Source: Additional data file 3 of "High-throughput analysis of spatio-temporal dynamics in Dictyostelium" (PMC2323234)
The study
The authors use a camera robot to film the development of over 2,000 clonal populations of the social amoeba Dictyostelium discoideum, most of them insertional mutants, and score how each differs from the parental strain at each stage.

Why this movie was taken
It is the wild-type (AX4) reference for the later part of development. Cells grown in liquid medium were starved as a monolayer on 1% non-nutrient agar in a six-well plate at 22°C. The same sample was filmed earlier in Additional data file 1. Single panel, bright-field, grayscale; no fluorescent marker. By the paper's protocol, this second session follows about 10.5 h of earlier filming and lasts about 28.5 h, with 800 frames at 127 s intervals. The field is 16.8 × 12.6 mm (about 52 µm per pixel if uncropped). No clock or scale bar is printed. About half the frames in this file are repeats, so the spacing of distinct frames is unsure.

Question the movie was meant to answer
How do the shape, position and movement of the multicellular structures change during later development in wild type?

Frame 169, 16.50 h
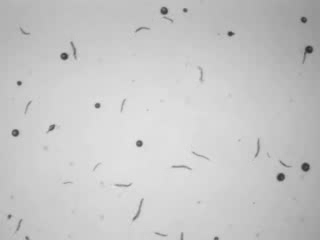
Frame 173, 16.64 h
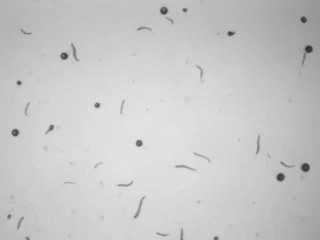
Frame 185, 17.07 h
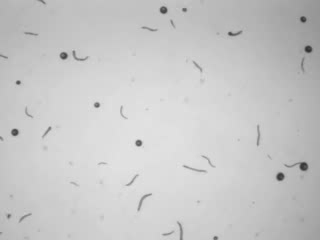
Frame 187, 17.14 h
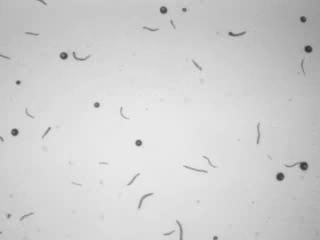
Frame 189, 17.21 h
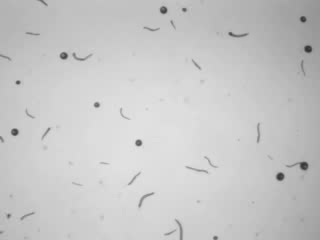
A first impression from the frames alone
Slugs share a weak heading twice, in opposite directions, with a scattered period between. From about 16.5 to 22 h most travelling slugs gain ground rightward. By 23 h headings split, by 28 h they are nearly even, and from about 35 h to the end about six in seven gain ground leftward, measured against fixed mounds and remnants. Slugs are known to follow light and heat gradients, so a reversed gradient is one inference. The camera light could itself be the cue. At 19.2 h the left half moved rightward while the right half was split, so the first phase might be convergence on a focus rather than a uniform heading. An interaction among slugs or selective entry from one edge is also possible. The background does not explain a reversal.

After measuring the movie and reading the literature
Slime-mould slugs drift right, scatter, then drift left
In one wild-type dish meant to be uniform, crawling slime-mould slugs mostly headed to the right of the picture for about six hours (24 of 29 at one time point), scattered for roughly ten hours, and mostly headed left by the end (24 of 27); what steered them was not tested.

What cannot be said comes first. Only one well shows slugs, no gradient was measured, and tracks rarely last from one phase to the other (1 track is common to 48 early and 31 late). The cause is therefore untested, and the change of heading is a property of the population in this field, not proven for each slug.

Seen. Slugs in a dark 22 C room should wander. Counting each tracked slug once per snapshot, headings are even at 13-14.5 h, then mostly right: 21 of 25 at 17.5 h, 24 of 29 at 20.5 h and 23 of 30 at 22 h. They split at 23.5 h (13 of 26) and stay scattered to about 32 h. A leftward majority builds slowly, is not significant at 34 or 35.5 h, and reaches 24 of 27 at 38.5 h. The first reader's 'six in seven from 35 h' is 25 of 31 over the window. Fixed objects do not show it, an overlay agrees by eye, and a random-rotation test that allows for picking the best time pair gives p=0.0005. Tracking-free matching gives the same sequence. Slugs move along their own axes, so they crawl. Tracks born inside the field show both biases. Among slugs followed through the two changes, 10 turned left and 2 right, while 25 kept their side.

Against. The right half alone is not significant early (12 of 21). Body axes are aligned early but not late. Neighbours resemble each other more than distant slugs at 16-17.5 h, so contact or kinship may add to the start.

Inferred. A weak shared cue that reversed is my best guess, at slightly under even odds. Slugs steer in 0.2 C/cm (PMC2211301) and to light (PMC12088058). Recorded lighting did not change, so imaging light did not reverse; temperature and light between exposures are unseen. An age-dependent sign change is possible, but the known heat switch is near 14 C. A self-made repellent is possible: slug material became right-heavy before the return. But travel itself causes that, the lag is about eight hours, and slugs do not avoid neighbours, though my test would miss weak avoidance. Convergence on a focus fits part of the first phase only.

The paper does not report this. All six figures and data file 4 were viewed; Fig. 6a pools trajectories without direction or time, and gradient sensing was not scored. What is left as new is an unforced time course in one well. Replicate wells from the same run would separate a room gradient from a process inside the well.

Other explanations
1. Density-driven return (about 0.2). FOR: moving slugs 15 left:10 right at 17.5 h, 9:18 at 26.5 h, 11:16 at 38.5 h; dark-area centroid (which includes mounds) 150 -> 188 px; centroid versus ux r=-0.77 over 18 autocorrelated points. AGAINST: rightward travel itself makes that imbalance; the return lags right-heaviness by about 8 h; no heading away from neighbours within 4 mm (cos -0.07, 0.01, 0.04, 0.08; SE 0.05-0.06). Power: an injected bias of 0.5 is clearly seen (0.22 and 0.36), one of 0.2 only marginally (0.04 and 0.19), so weak or long-range repulsion is not excluded.
2. Fixed cue, response sign changing with age (about 0.12). FOR: fixed imaging light; slugs slow from 0.7-0.9 to 0.45 mm/h; sign switches are known for heat. AGAINST: in AX2 the switch was at about 14 C and steering near 20-22 C is strongly to warmth.
3. Convergence on a focus in the first phase only (about 0.1). FOR: left half stronger; inward cosine 0.28 and 0.19. AGAINST: right half positive in all four snapshots, 0.55 at 22 h.
4. Chance, or shared heading by contact, siblings or trails (about 0.08). FOR: one well; near > far similarity at 16-17.5 h. AGAINST: a check null; late near similarity 0.04 below far 0.27 at 38.5 h.
5. Edge entry, drift or tracking artefact (about 0.05). AGAINST: interior-born tracks, fixed-object control, block matching. Because tracks break, replacement of slugs may add to the change.

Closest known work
Nearest: PMC2211301 (opened in passages). Slugs orient in a 0.2 C/cm gradient; AX2 goes to warmth most accurately at T4-T5 (20-22 C) and weakly to cold at T1 (14 C). Same: population heading bias, possible sign switch. Differs: imposed gradient, switch between temperatures, endpoint trails.
PMC12088058 (opened in passages): automated tracking of slugs in dark or lateral light; accuracy rises with size. Same: time-lapse heading statistics. Differs: imposed light; no reversal in passages read. No size effect here per track (Spearman -0.09, 0.21, -0.08, -0.03).
PMC3085826 (opened in passages): light and heat steering share signalling; no reversal in those passages.
Left as new: only the unforced time course (right, scattered, left) in one well. Searches 18, 19, 21, 22, 23, 27, 28 found no such report, but older slug-repellent and thermal-adaptation papers, known from memory, were not in the open corpus.

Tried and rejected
Drift or jitter (registered; fixed objects; first-pass registration drifted about 1 px per block, a check, and was replaced). Tracker artefact (block matching; overlay). Illumination change (none). Edge arrivals only. Size effect (none per track; larger slugs looked more biased in the 20.5, 22 and 38.5 h snapshots, not at 17.5 or 19 h). Local avoidance (none; low power for weak bias). Speed asymmetry (0.71/0.65, 0.78/0.62, 0.46/0.51, 0.35/0.40 mm/h right/left). Body-axis test: early yes, late no. Repeated frames: no exact duplicates in the 400 kept frames. Corrected from the first version: the final heading tilts up, not down, and turning within followed slugs is a minority event.

